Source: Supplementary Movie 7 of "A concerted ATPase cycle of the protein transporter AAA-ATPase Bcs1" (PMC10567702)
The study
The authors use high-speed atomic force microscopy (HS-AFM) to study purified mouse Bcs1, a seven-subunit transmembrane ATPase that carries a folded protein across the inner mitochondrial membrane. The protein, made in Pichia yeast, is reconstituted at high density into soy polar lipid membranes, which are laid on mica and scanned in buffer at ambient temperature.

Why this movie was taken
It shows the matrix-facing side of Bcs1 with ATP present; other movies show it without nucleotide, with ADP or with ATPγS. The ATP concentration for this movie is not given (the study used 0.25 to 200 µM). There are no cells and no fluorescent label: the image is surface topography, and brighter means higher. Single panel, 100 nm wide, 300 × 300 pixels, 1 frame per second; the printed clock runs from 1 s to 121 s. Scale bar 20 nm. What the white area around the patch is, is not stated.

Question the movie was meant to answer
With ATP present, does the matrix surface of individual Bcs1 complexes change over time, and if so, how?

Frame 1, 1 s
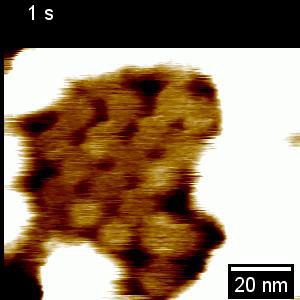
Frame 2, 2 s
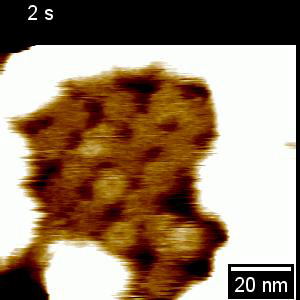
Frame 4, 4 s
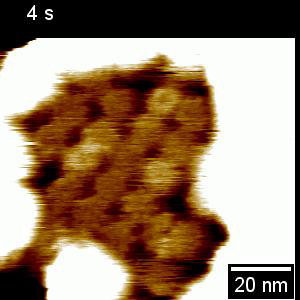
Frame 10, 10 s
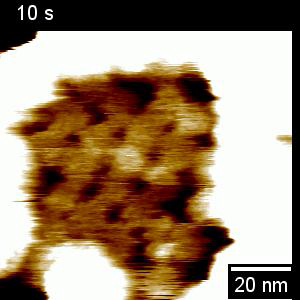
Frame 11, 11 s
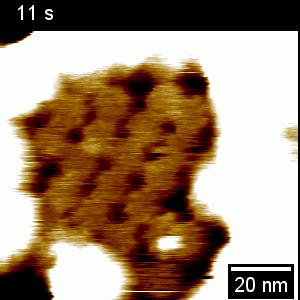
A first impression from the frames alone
Single heptamers make rare, brief, whole-ring upward excursions from a dominant low state. Individual rings about 10 nm wide rise as complete discs and fall back at the same site while the pits around them persist, usually within one or two frames and without their neighbours following. The high discs often have a rim and a dipped centre (52, 72, 118 s), whereas low rings are flat. Structures and the companion nucleotide movies suggest the low flat form is ATP-like and the brief high form apo/ADP-like. If so, a ring waits mostly with ATP bound and passes quickly through the open state, with all seven subunits moving together. Nucleotide state and single subunits are not visible, so the assignment and the concertedness are inference.

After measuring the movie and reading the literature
Protein rings pop up briefly, one by one
With ATP present, 14 of the 15 seven-part protein rings measured rose at least once from a low flat shape, mostly for a single one-second frame, which is what the source paper already shows and measures in far more detail.

Bcs1 moves a folded protein through the inner mitochondrial membrane using seven identical ATPase subunits. The first reader saw single rings rise briefly from a dominant low form and read this as a ring that waits with ATP and passes quickly through an open state. The causal tests (ATP dose, hydrolysis-dead protein, subunit timing) cannot be run on this movie, so the reading rests on the source paper, which reports the first and third itself. I found no mutant in what I read.

What is seen: 14 of 15 ring sites rise at least once and 12 rise four or more times. Of 112 upward events, 102 last one or two frames, and the high state fills 8.7% of ring-frames. The movement is one-sided, 6.06 rises against 0.33 equal falls per ring per 100 s, and neighbours do not follow.

What is weaker: the dipped centre is clear in 2 of 8 rings profiled, the lower-edge ring brightens mainly on one side, and some marginal events are scan noise.

Among other movies, ATP Movie 5 shows the same behaviour (4.5 rises per ring per 100 s). ATP Movie 6 did not reproduce it in five roughly placed rings, 1.65 up against 1.27 down. The ATPγS control needs care: its rate is low at the same threshold (0.85), but its display contrast is half. Scaled for contrast it gives 4.3 rises and 3.8 falls, which is symmetric noise. The difference from ATP is therefore the upward bias, not the raw rate. Apo and ADP rings stay open by eye, but excursions there could not be measured usefully.

The paper describes this switching, cites this movie, and assigns low to ATP and high to apo/ADP. It plots one-frame excursions of 0.72 nm, and a high dwell that shortens with ATP while the low dwell stays near 5.6 s. That is the check the first reader proposed. Line scans show both sides of a ring switching with zero lag in 178 traces, within 270 µs, and Supplementary Fig. 2 resolves seven subunits shifting together in one ring. Concertedness is not demonstrated at 1 frame/s; a reviewer made a similar point. Later cryo-EM found uniform rings during turnover.

What is left is uneven activity between rings (p = 0.004) in one movie, confounded by edges and contrast. The finding is real, but it is already in its source paper.

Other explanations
- Scan-line noise or flattening. For: streaks, half-raised discs, and down events at low thresholds. Against: site-locked discs and 6.06 up vs 0.33 down. About 2% as main cause; it contaminates marginal events, mainly in L, N and O.
- Tip deformation or mobile debris. For: bright fixed object beside O. Against: ATPγS rings under the tip show no upward bias after scaling; the paper's high dwell depends on ATP. About 3%.
- Strong neighbour coupling or patch-wide switching. Against: both null tests. Below 3%; weak coupling not excluded.
- Sequential subunit rise. Not testable here; the paper's line scans require coupling faster than about 30-40 µs.

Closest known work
- PMC10567702 (source, opened): nearest and the same finding, with the ATP titration and fast line scans that the first reader asked for. Nothing in the finding is left as new.
- PMC11143374 (opened, passages): cryo-EM during ATP turnover; mostly uniform ATP-bound rings, few in ADP form, no mixed intermediates. Same conclusion, static method.
- PMC12219900 (opened, passages): substrate-bound Bcs1; cites the source for concerted changes.
- PMC5984625, PMC6917787 (abstracts only, not opened): HS-AFM of ClpB and Abo1, whose rings become spirals or asymmetric.

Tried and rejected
- Neighbour coupling and patch-wide synchrony: within shifted-time nulls.
- Duplicate frames and drift as causes: excluded.
- Rim and dip as a general mark of the high state: 2 of 8 rings.
- Raw ATPγS rate as a control: weakened by display scaling; replaced by up/down asymmetry.
- Apo and ADP as rate controls: up vs down 10.2 vs 8.9% and 12.5 vs 6.2% of ring-frames, noise about 13 grey levels; unusable.
- Movie 6 as a replicate: not reproduced; ring positions only approximate.
- A trend over the movie: occupancy 9.6% then 7.9%, no test run.

